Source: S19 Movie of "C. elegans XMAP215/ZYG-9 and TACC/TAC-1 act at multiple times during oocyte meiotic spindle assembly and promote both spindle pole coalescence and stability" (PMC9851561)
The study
The authors use fast-acting temperature-sensitive alleles of zyg-9 and tac-1, which work at 15°C and lose function at 26°C, and shift the temperature during live imaging to test when these microtubule regulators are needed in oocyte meiotic division.

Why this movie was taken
It belongs to the metaphase upshift experiments, where the temperature is raised after a bipolar spindle has formed and chromosomes have aligned. It shows one zyg-9(or634ts) oocyte in meiosis I, filmed in utero in a whole worm by spinning disk confocal. GFP::ASPM-1 (cyan) marks spindle poles; mCherry::H2B (magenta) marks chromosomes. Single panel, an Imaris 3D view of stacks 20 µm deep (1 µm steps), taken every 10 s; playback 5 frames per second. The caption says the movie runs from the upshift to the end of meiosis I. An orange sphere added by the authors marks the upshift; it is absent from the first frame supplied and present in the last, so its exact timing is unsure. No clock is printed. Scale bar 1 µm.

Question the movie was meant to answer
What happens to the spindle poles and chromosomes when ZYG-9 is inactivated at metaphase?

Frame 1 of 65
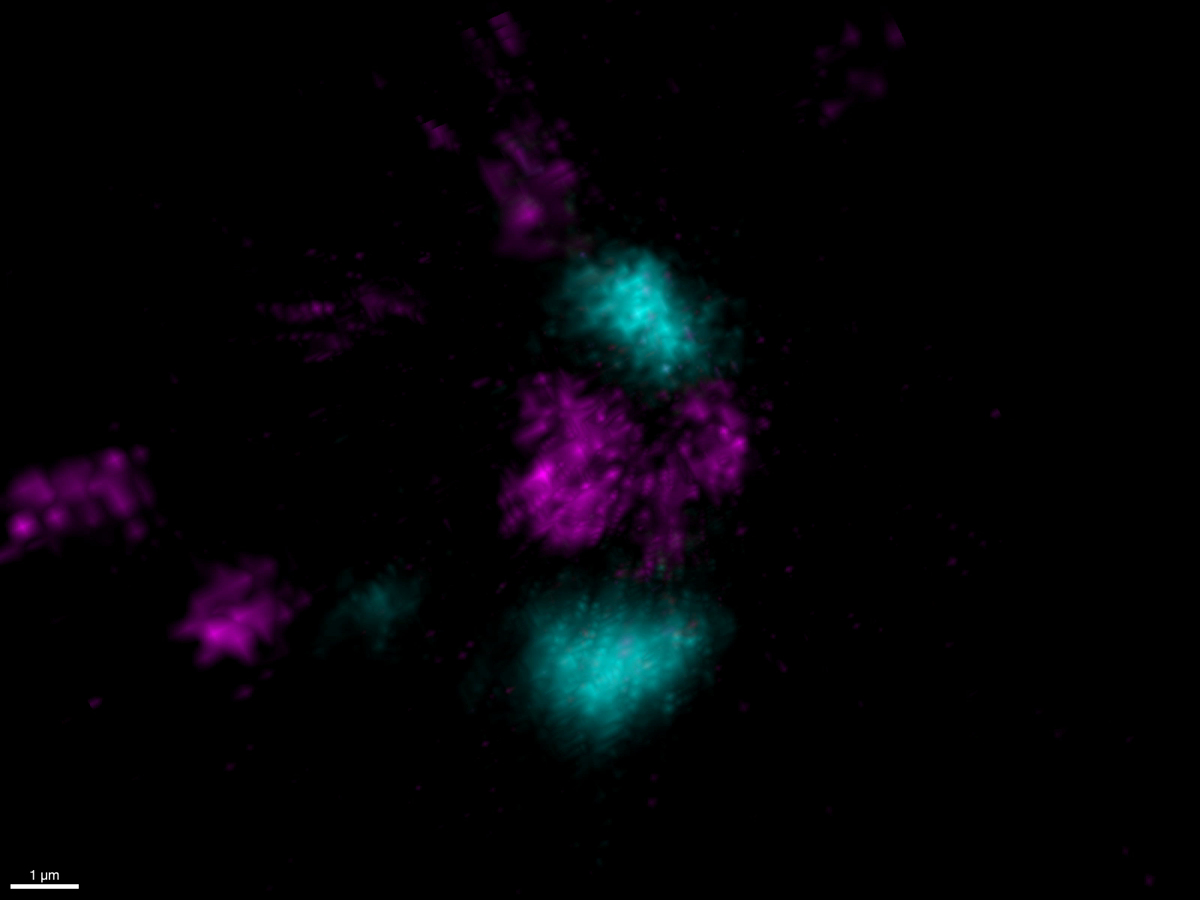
The oocyte is holding a bipolar meiosis I spindle at about metaphase, with two ASPM-1-rich poles roughly 5 µm apart and the chromosomes gathered between them. C. elegans oocytes lack centrosomes, so in normal meiosis microtubules assemble around the chromosomes and their minus ends are sorted and clustered into poles; ASPM-1 gathers where those minus ends concentrate. Six bivalents then align, and at anaphase the homologs separate, one set going to the first polar body.

ZYG-9 belongs to the XMAP215 family, which in other systems promotes microtubule growth by adding tubulin at plus ends, and it works with TAC-1. Because this allele loses function quickly at 26°C, the upshift asks whether ZYG-9 is still needed once bipolarity exists, separately from its role in building it.

The poles are broad, one of them wider and more diffuse. H2B lies in a large mass and a smaller one with a strand reaching toward the wider pole, so the alignment is not a tidy plate, though individual bivalents are not resolved. A faint ASPM-1 patch lies apart from the wider pole, perhaps a small extra cluster of minus ends. The H2B signal farther away probably belongs to other nuclei, such as sperm or somatic cells. The upshift marker is absent, so I treat this as the starting state.

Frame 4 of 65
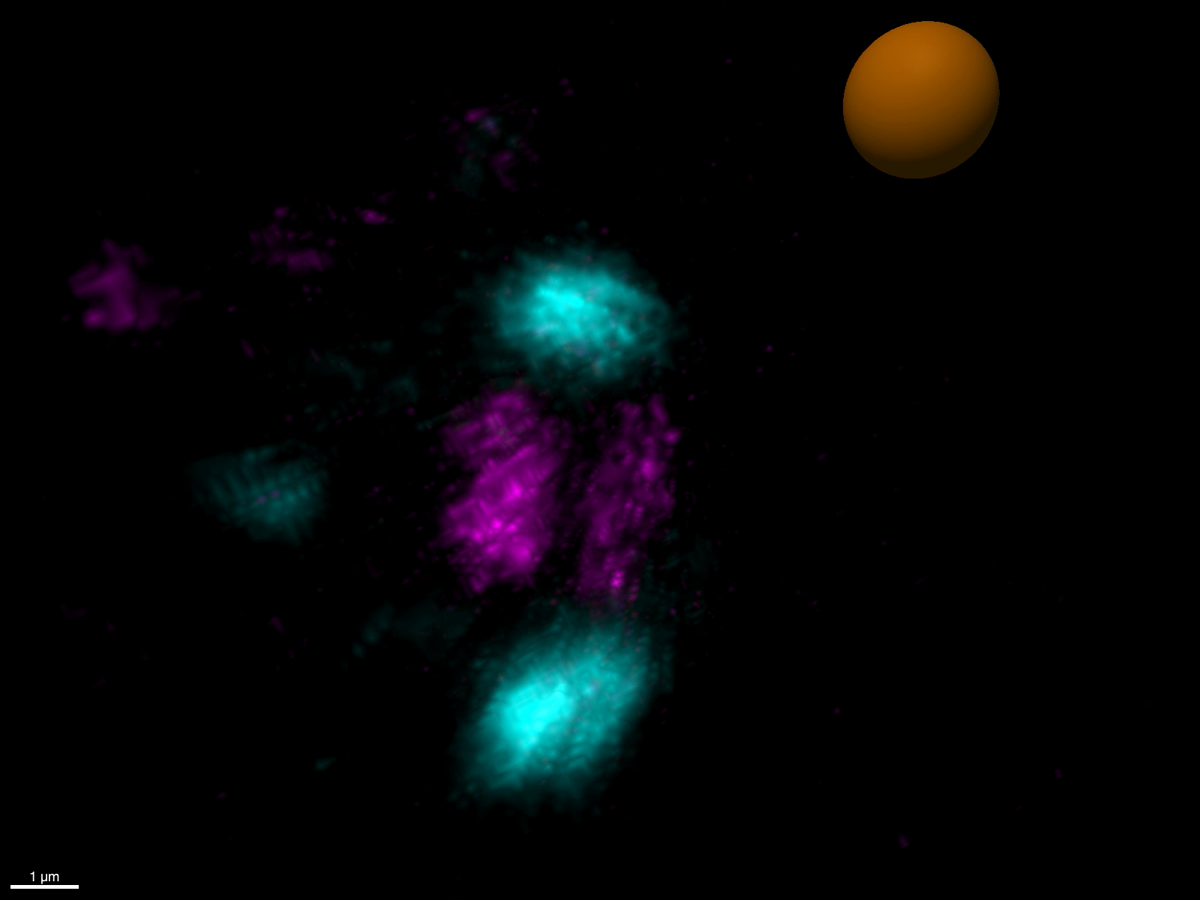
The spindle stays bipolar through the first tens of seconds of the upshift, so losing ZYG-9 activity, if it has already begun, has not collapsed the poles. The upshift marker is present from frame 2, which puts the start of warming about 10 s into the movie. Both ASPM-1 poles remain single and concentrated, and the wider one has gained a brighter core, perhaps through tighter minus-end clustering, although refocusing on warming could contribute. Pole separation rises only slightly, from about 5.3 to 5.9 µm, too little to call elongation yet.

The chromosomes remain between the poles, now as two groups stretched along the spindle axis with a clearer gap between them. This gap runs pole to pole, so it is not homolog separation; bivalents may be reorienting, or the spindle may have rolled.

The faint ASPM-1 patch noted earlier persists, brightens and lies farther from the wider pole, beside the chromosomes. That strengthens the case for a real ectopic minus-end cluster, but because it predates the marker, the upshift cannot have created it.

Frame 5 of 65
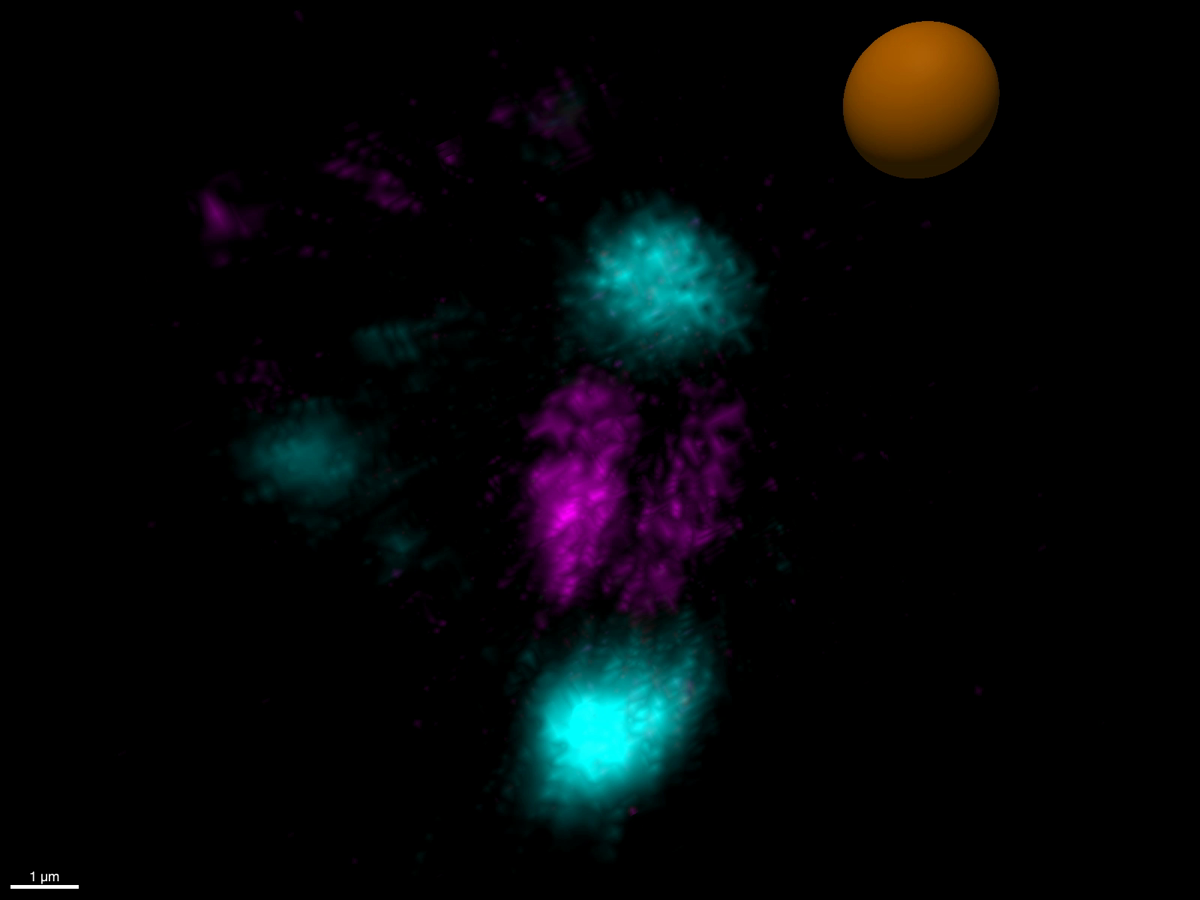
The spindle is still bipolar 10 s later, and the chromosomes stay in two groups stretched along its axis without moving toward either pole, so homolog separation has not begun. The oocyte as a whole has shifted, because distant H2B-positive nuclei move the same way as the spindle. This is probably worm movement rather than spindle transport.

Relative to each other, the poles are a little farther apart, roughly 6.0 to 6.6 µm. Together with the earlier rise this hints at lengthening, but a tilting spindle could produce the same change.

The poles now differ more. One keeps a dense ASPM-1 core, while the other has become rounder and more even, without its brightest center. Minus ends may be less tightly focused there, an early effect one might expect if ZYG-9 is failing, but a focus change on one side could mimic it in a single step.

The extra ASPM-1 patch persists about 4 µm from the nearer chromosome group, with fainter patches beside it, and shows no sign of merging into a pole.

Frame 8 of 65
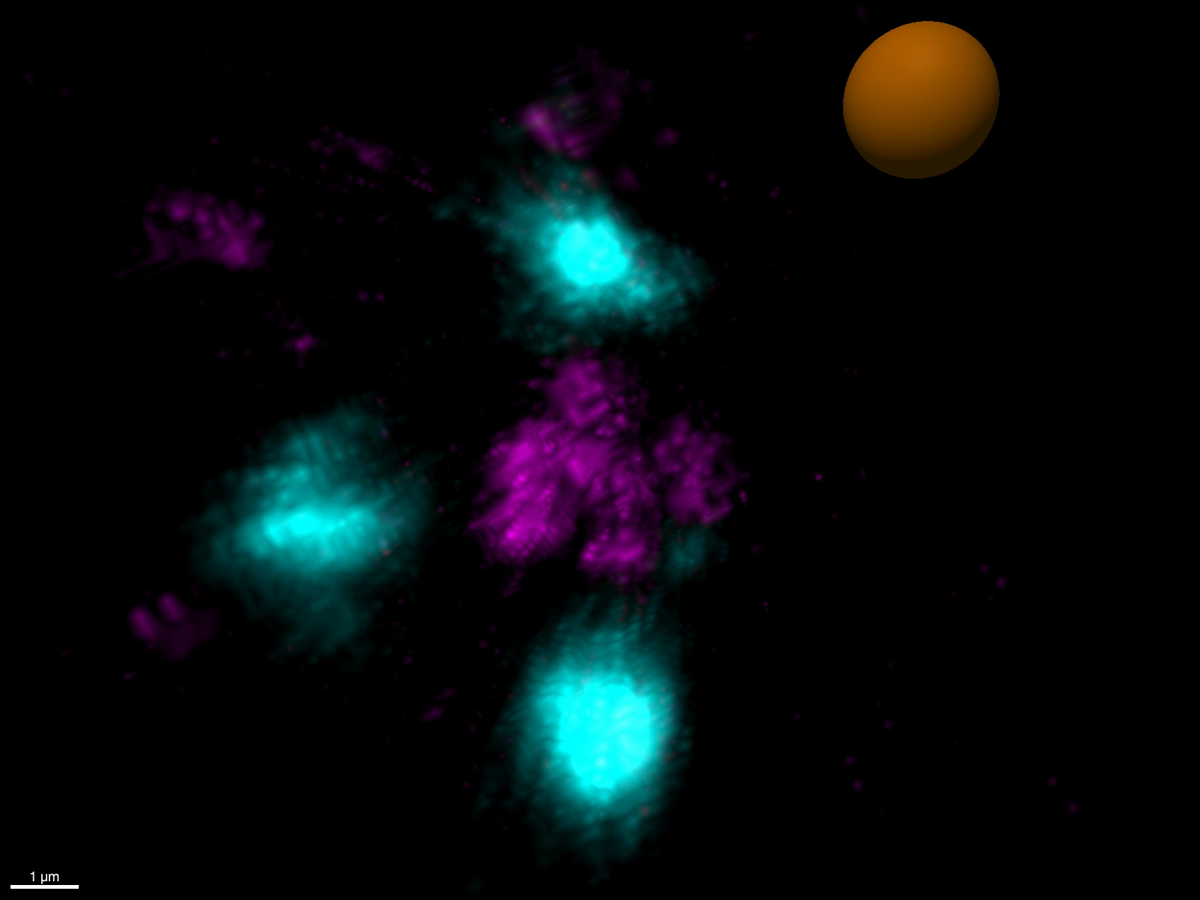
The oocyte is turning a bipolar spindle into one with a third pole-like focus, about a minute after warming began. The extra ASPM-1 patch first spreads into a loose wedge, then condenses and keeps brightening until it rivals the poles in size, about 4 µm to the side of the chromosomes. Refocusing may add some brightness, but this cluster gains far more than the main poles. Neither main pole shrinks or visibly splits to supply it, so it probably gathers scattered minus ends or newly formed microtubules. Its growth suggests that ZYG-9 normally limits such competing foci, although its seed predates the upshift.

The pole that lost its bright center regains it within 10 s, so my earlier suggestion of failing focus there does not hold. Its outline is now more ragged, and another faint ASPM-1 patch sits beside the chromosomes opposite the third focus.

The chromosomes have broken from two axial groups into several lobes, one facing the new focus, perhaps under sideways pull. They still lie between the main poles, now about 7 µm apart, with no homolog separation.

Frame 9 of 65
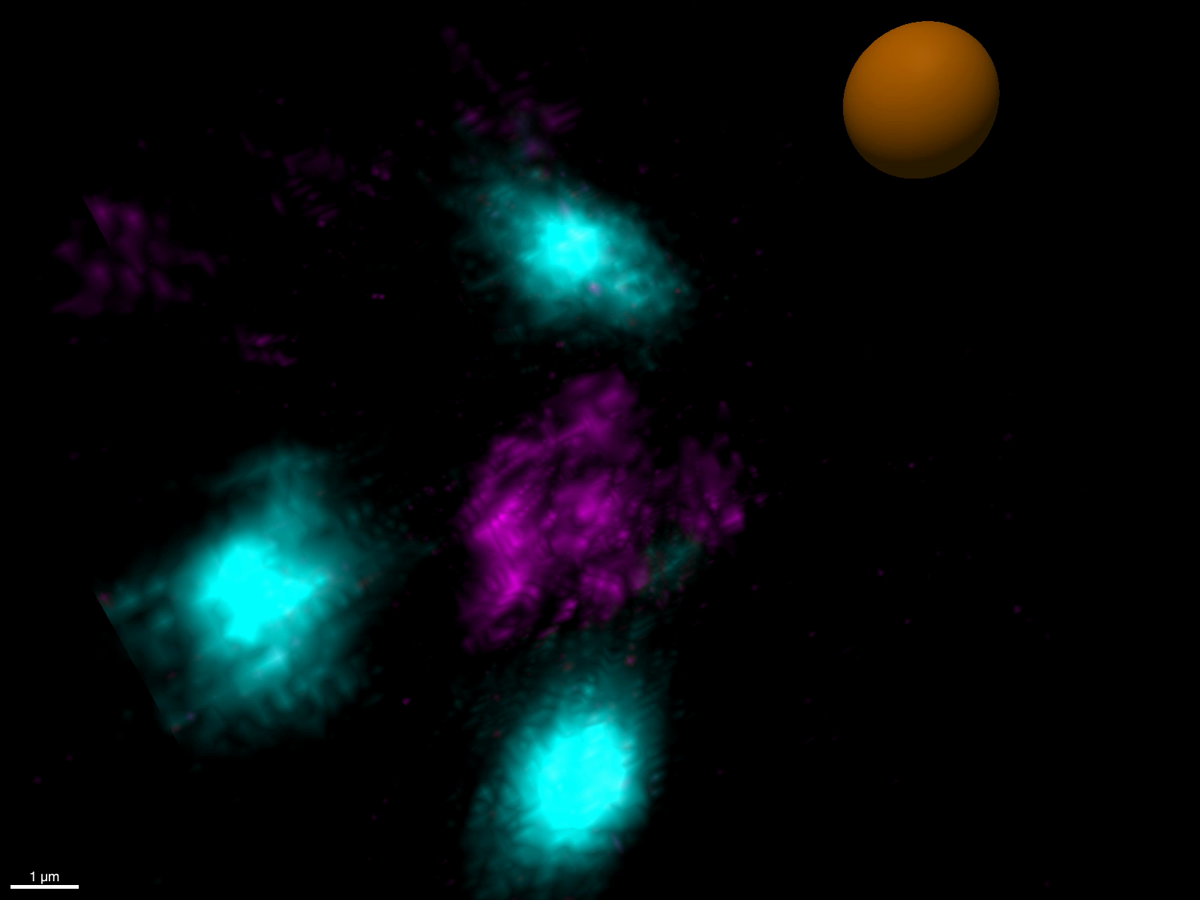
The third focus now looks as large as a main pole: over 10 s its projected area grows by about 80% and its faint, elongated bright center becomes a large, dense ASPM-1 core. Some of this probably reflects crosslinking and minus-end motors gathering more minus ends, so clustering seems to work even if ZYG-9 is failing; what seems lost is the restriction to two poles. Not all of the gain can be assembly, however. The whole spindle appears larger and brighter in this frame, and the third focus ends in a straight edge where it meets the limit of the imaged volume, so it has probably moved in depth. The original poles persist, one with a less intense core, which is not evidence that ASPM-1 is moving to the third pole.

All three poles lie farther out, the main pair about 7.7 µm apart and the third nearly 5 µm from the chromosomes. Outward pushing by microtubules could do this, but the oocyte shifts again and a change of depth or tilt could produce the same spread.

The chromosome lobes now form a broader mass extending toward the space between the third pole and the nearer main pole, with one small group still apart. This may reflect competing attachments, but homologs have not visibly separated.

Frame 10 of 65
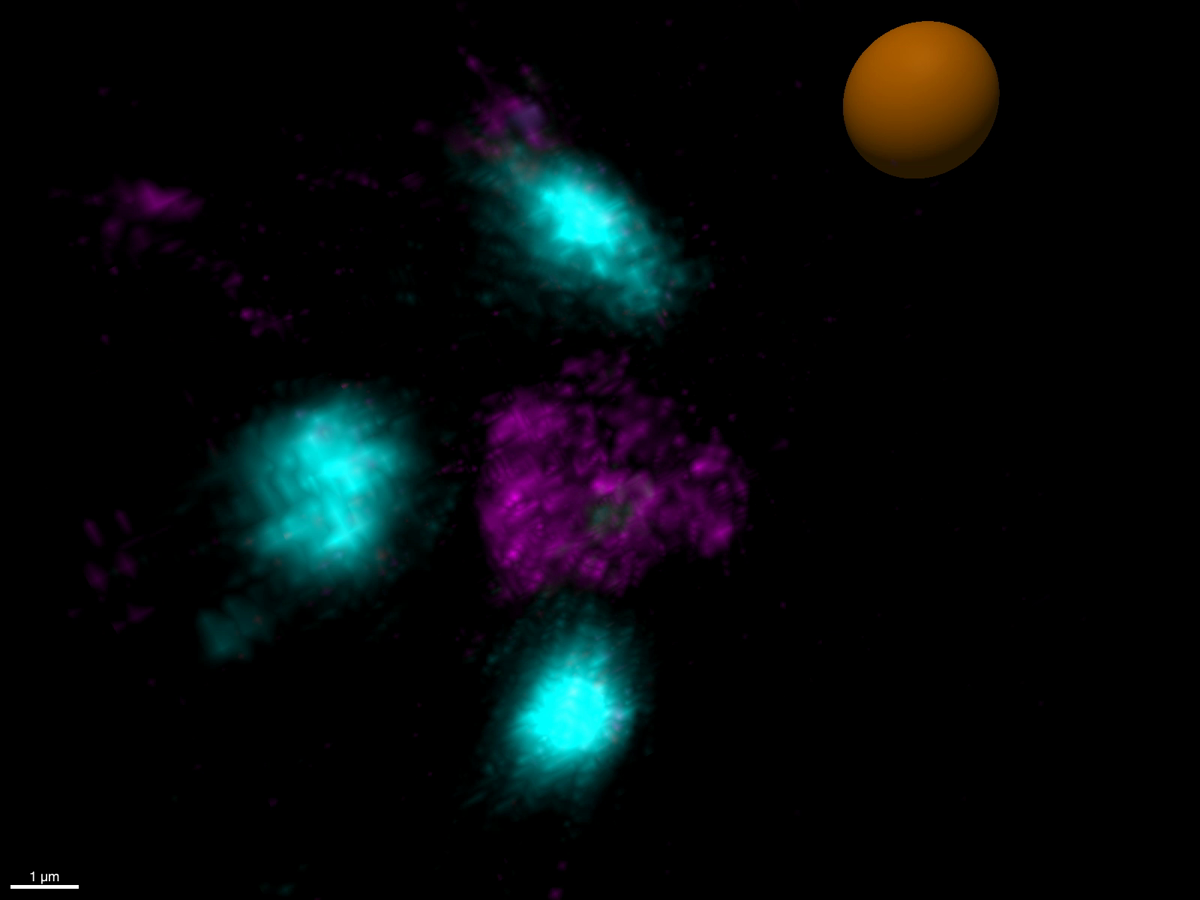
The oocyte keeps three ASPM-1 poles, but the third looks weaker again: within 10 s it shrinks by nearly a third in projected area and its dense core breaks into several bright ridges. Minus-end bundles there may still be loosely crosslinked and rearranging. Much of the change is probably depth, however, because total ASPM-1 signal falls by about a quarter and one main pole's dense core is also nearly halved over the same interval. The previous frame's swelling was therefore at least partly transient.

The third pole also swings back to about 4 µm from the chromosomes, roughly midway between the main poles, which are now about 7.1 µm apart. This reversal argues against steady outward pushing; tilt or worm movement probably explains part of the earlier spread. A faint ASPM-1 fragment lies outside the third pole, but the pole was near the edge of the imaged volume, so shedding is uncertain.

The chromosomes draw into a broader block that takes in most of the stray group, with a flattened side facing the third pole. Pull from three directions could hold them centrally; homologs have not visibly separated.

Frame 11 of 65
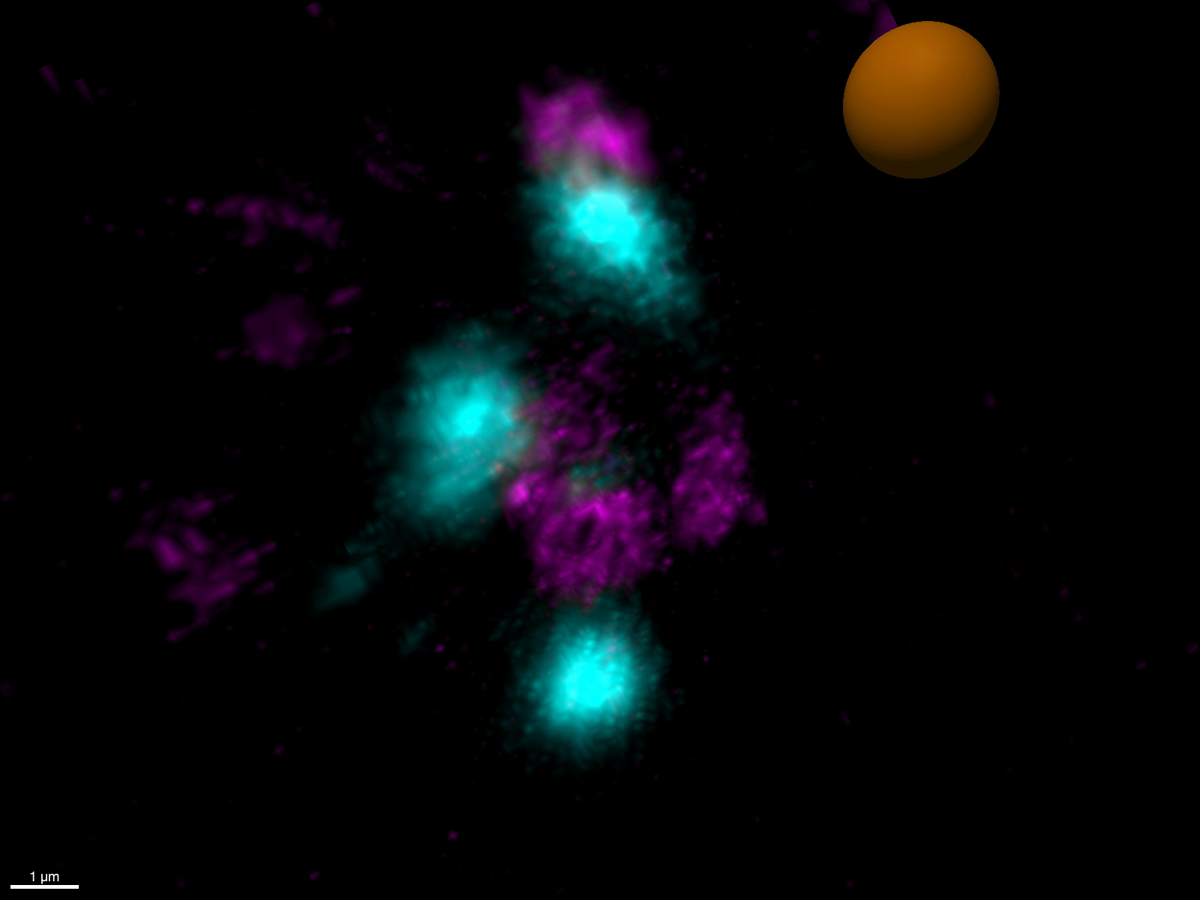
The third pole now sits against the chromosomes, having closed from about 4 to 2.5 µm in 10 s and come nearer both main poles. Minus-end motors drawing it inward could do this, but I favor a roll of the spindle about its long axis. The main poles barely move while the third pole, its faint outer fragment and the H2B-positive nuclei on that side all shift the same way. Its apparent contact with the chromosomes may therefore be partly overlap in depth.

Within the third pole, ASPM-1 changes from several ridges to one small core in a dimmer cloud. Minus ends may be refocusing, but its core has fluctuated every frame.

The block of chromosomes opens again into a larger group beside the third pole and a smaller one opposite it. The gap runs roughly along the main axis, so this is not homolog separation. The H2B brightening outside one main pole did not visibly leave the spindle, so it is probably a neighboring nucleus.

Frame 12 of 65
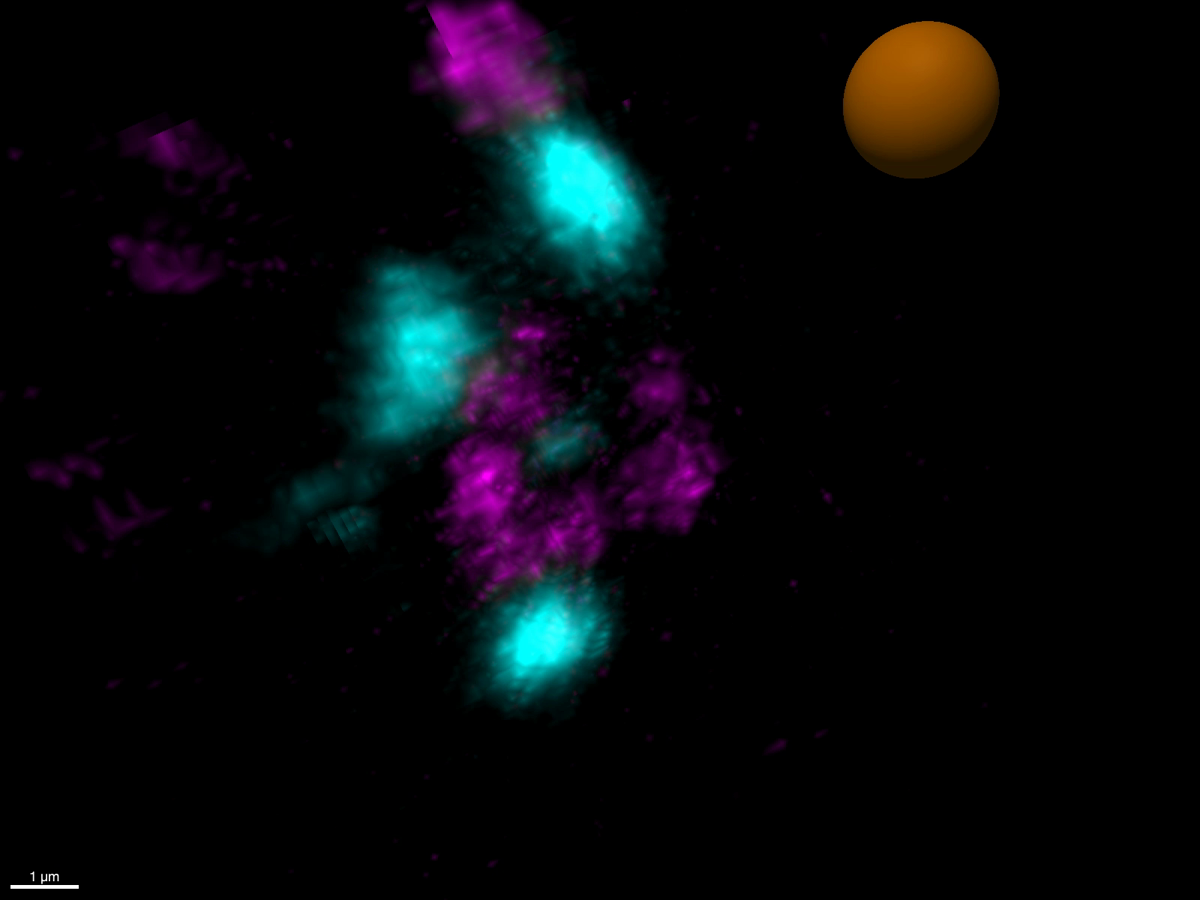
The oocyte keeps its three-pole arrangement, but the chromosomes loosen again into separate lobes about two minutes into the movie. Spacing among the poles hardly changes, with the main pair still about 6.7 µm apart, so the spindle is neither collapsing nor elongating.

The larger chromosome group opens into at least three lobes, one beside the third pole and another nearest a main pole, and a small rounded lobe now stands out within the group opposite. Together they ring a faint ASPM-1 patch that was already partly visible and is now clearer. It may be unfocused minus ends among the chromosomes, although it could lie at another depth. Uneven pulls may be spreading the bivalents, but homologs have not visibly separated.

The third pole exchanges its small core for an elongated, patchy one, so its clustering remains unstable while both main poles stay dense. Its outer fragment now looks like a longer trail, perhaps a loose extension.

H2B outside one main pole moves farther from it, along with the surrounding nuclei, supporting its identity as a neighboring nucleus.

